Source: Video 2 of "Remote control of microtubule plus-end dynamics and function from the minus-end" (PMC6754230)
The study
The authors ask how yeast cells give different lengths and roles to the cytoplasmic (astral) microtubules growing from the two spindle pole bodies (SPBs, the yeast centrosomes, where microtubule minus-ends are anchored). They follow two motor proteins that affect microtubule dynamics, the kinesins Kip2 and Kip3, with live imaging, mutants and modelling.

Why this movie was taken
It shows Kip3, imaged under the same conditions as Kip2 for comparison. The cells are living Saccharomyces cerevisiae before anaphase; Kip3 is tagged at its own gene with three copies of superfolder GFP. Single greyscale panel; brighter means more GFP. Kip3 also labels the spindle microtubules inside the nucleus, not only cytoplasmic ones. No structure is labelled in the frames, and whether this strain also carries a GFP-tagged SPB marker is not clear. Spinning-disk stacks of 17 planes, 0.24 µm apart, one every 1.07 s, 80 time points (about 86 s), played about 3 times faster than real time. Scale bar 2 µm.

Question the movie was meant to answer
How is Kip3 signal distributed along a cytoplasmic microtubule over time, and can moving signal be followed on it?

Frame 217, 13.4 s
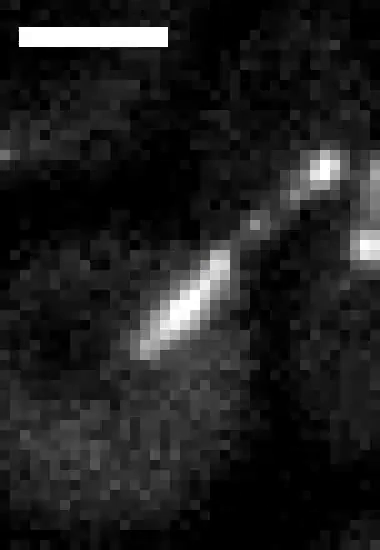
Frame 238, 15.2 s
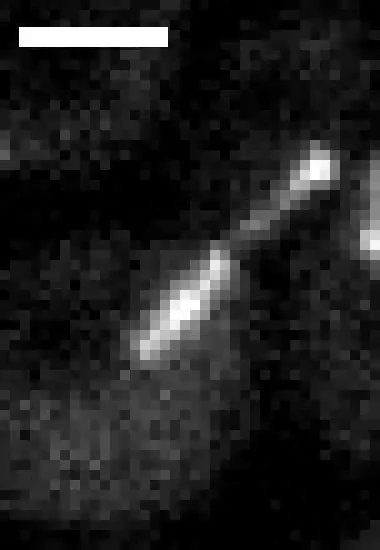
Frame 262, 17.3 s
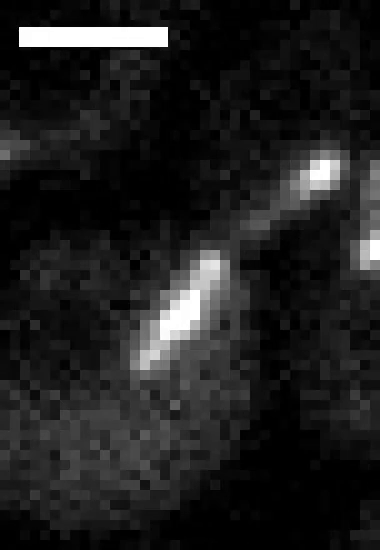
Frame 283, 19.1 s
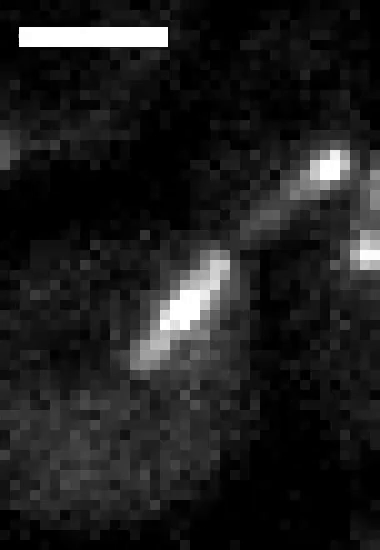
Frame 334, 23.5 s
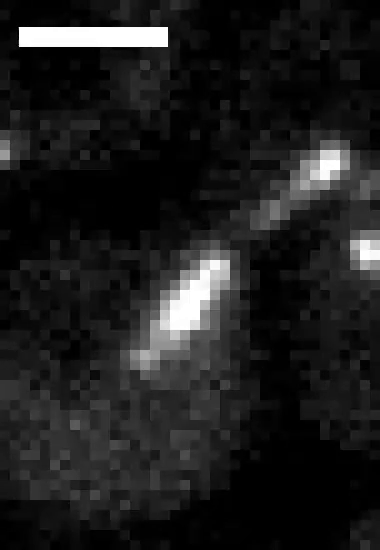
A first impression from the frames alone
The flickering shaft patch lines up as one slow outward track lasting about 30 s. The notes judged the patch a few images at a time and found no track. Joined across the sheets, its distance from the bud-facing spindle end rises almost in order: about 0.7 µm at 13.4 s, 1.0 at 25.6 s, 1.3 at 32.0 s, 1.4 to 1.5 at 38.5 to 41.0 s and 1.6 at 43.4 s, while the plus-end stays near 2.0 to 2.2 µm. This is roughly 30 nm/s by label times, slower than the 50 nm/s used in the notes for Kip3 walking. The drift is several pixels, so single-frame noise alone would not give it. Inference: it could be a slow or often-pausing Kip3 cluster, a region where motors queue, or the growing plus-end of a second, shorter microtubule bundled along the first and carrying its own Kip3 pool. Patch identity is lost in several images, so chance linking of successive landings remains possible.

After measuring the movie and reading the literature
Slow Kip3 band creeps outward along one microtubule
In the one yeast cell filmed, a band of the motor protein Kip3 creeps outward along a cytoplasmic microtubule at about 24 nm per second for about 35 seconds, but the movie cannot tell slow, pausing or successive motors from the growing end of a hidden second microtubule.

Kip3 is a motor that walks toward microtubule plus-ends and helps limit their length. The first reader proposed that a flickering patch on a bud-directed microtubule is one slow outward track. This is one cell and one microtubule, in the only Kip3 movie, and the tests that would settle the cause (tubulin or Bim1 in a second colour, motor-dead Kip3, 3D stacks) cannot be run.

I rebuilt the 80 distinct time points and made a kymograph from the bud-facing spindle end. An outward band is there. A secondary peak moves almost in order from about 0.65 to 1.4 µm between 2 and 34 s, while the tip peak stays mostly between 1.7 and 2.1 µm. The true span is 35 s, not 30. Correlation without linking peaks gives 22-27 nm/s at lags of 2-9 s, well above shuffled rows, and reads 70-84 nm/s for a known Kip2 run.

Several results cut the other way. Leaving the average profile in lowers the speed to 12-15 nm/s. Automated slopes were 6-13 nm/s because the picker changed tracks. Against a stricter shuffle the path score is marginal, and a second band that starts near 33 s fails on score, though its speed exceeds that null. The whole Kip2 movie also reads 21-28 nm/s, apparently from static structure. So the band is real, but that it is one object is not shown.

What moves is inferred. The source paper reports rare Kip3 speckles moving outward from random places, citing this movie, at 50 ± 30 nm/s in ten cases. None of 120 simulations of walkers all at 50 nm/s looked like this; about a quarter with the published spread did. I favour slow, pausing or successive unequal Kip3 motors, about 55%.

The main rival, about one in three, is a shorter second microtubule growing alongside. Growth speed, 23 nm/s, matches; wild-type spindles have one to two astral microtubules; and the bleach-corrected patch brightens as it moves out, as Kip3 at longer plus-ends does. Against it, the shaft behind the patch is dimmer than ahead, no clear spot survives at 1.5 µm when the tip shrinks past, and no lateral split is seen.

Moving Kip3 is already in the source paper; what is added is one measured slow example. For this cell, Kip3 signal alone cannot separate slow motors from hidden microtubule growth.

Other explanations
1. Growing plus-end of a shorter second microtubule beside the first, with its own Kip3. About 33%. For: speed matches the paper's growth speed of 1.4 ± 1.1 µm/min, 23 nm/s; wild-type pre-anaphase spindles have one to two astral microtubules, mean 1.28; bleach-corrected patch brightness roughly doubles as its distance doubles, as Kip3 at plus-ends rises with length; the tip rests where track 2 ended. Against: no brighter overlap zone behind the patch; no clear spot left at ~1.5 µm after the main tip shrinks past at 43-50 s; no lateral split (limited by resolution). A mean of 1.28 is per spindle over both poles, so two from one pole is less common.
2. Chance linking of unrelated landings as the whole story. About 8%; overlaps the favoured reading. For: staircase shape, marginal column-shuffle score for track 1 and failed score for track 2, 1-19% of simulations. Against: row-shuffle nulls and same speed at all lags.
3. Motor queue at the tip. About 2%. A jam should extend backward from the plus-end (established logic); this band approaches from behind.
4. Tilt, pole movement, fading or clipping. About 2%. Against: changing distance ratio, band visible in fixed and smoothed references, local peak used. Low lab-frame slope and lack of z-stacks leave a residue.

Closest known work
Nearest: PMC6754230 (opened; source paper). Same motor, setup and outward-moving Kip3 speckles, mean 50 nm/s with wide spread, and it cites this very movie. Left as new: only the measurement of one slow, uneven ~24 nm/s band lasting ~35 s in this cell and its match to microtubule growth speed.
PMC6216294 (opened, passages): fission yeast kinesin-8 Klp5/6 runs and length-dependent accumulation; says single microtubules and small bundles cannot be told apart. Other organism; no slow band in the passages read.
PMC9259035 (opened, passages): Kip3 drives kinetochores to plus-ends in yeast lysate; reconstituted cargo transport.
PMC8044202 (opened, passages): Kip3 walking interrupted by brief stick-slip motion; a model, not cells.
PMC10130750 (opened, passages): same group, Kip2 speckles and in vivo queue discussion; not Kip3 tracks.
PMC5595808 (opened, passages): one to two astral microtubules per wild-type spindle; no Kip3.
PMC3983083 (opened, passages): astral microtubule pivoting; no Kip3 track.

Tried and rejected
Best-path tracker as a speed meter: it read 23-32 nm/s on a known Kip2 run and near-zero medians in all simulations, including 23 nm/s walkers, so it was replaced by space-time correlation, which recovered 25 and 50 nm/s in simulations and 70-84 nm/s for that run. The path bootstrap is kept only as a secondary figure. Four-frame automated slopes: mixed tracks 1 and 2. Correlation without mean subtraction: 12-15 nm/s, dominated by the static gradient. Long lags in half-windows: unstable. Whole Video 1 correlation: static structure. Lateral separation: no split, resolution-limited. Other microtubules at the edges of Video 2 are cut off and were not measured. Literature searches returned no nearer report, but cover only openly licensed papers.

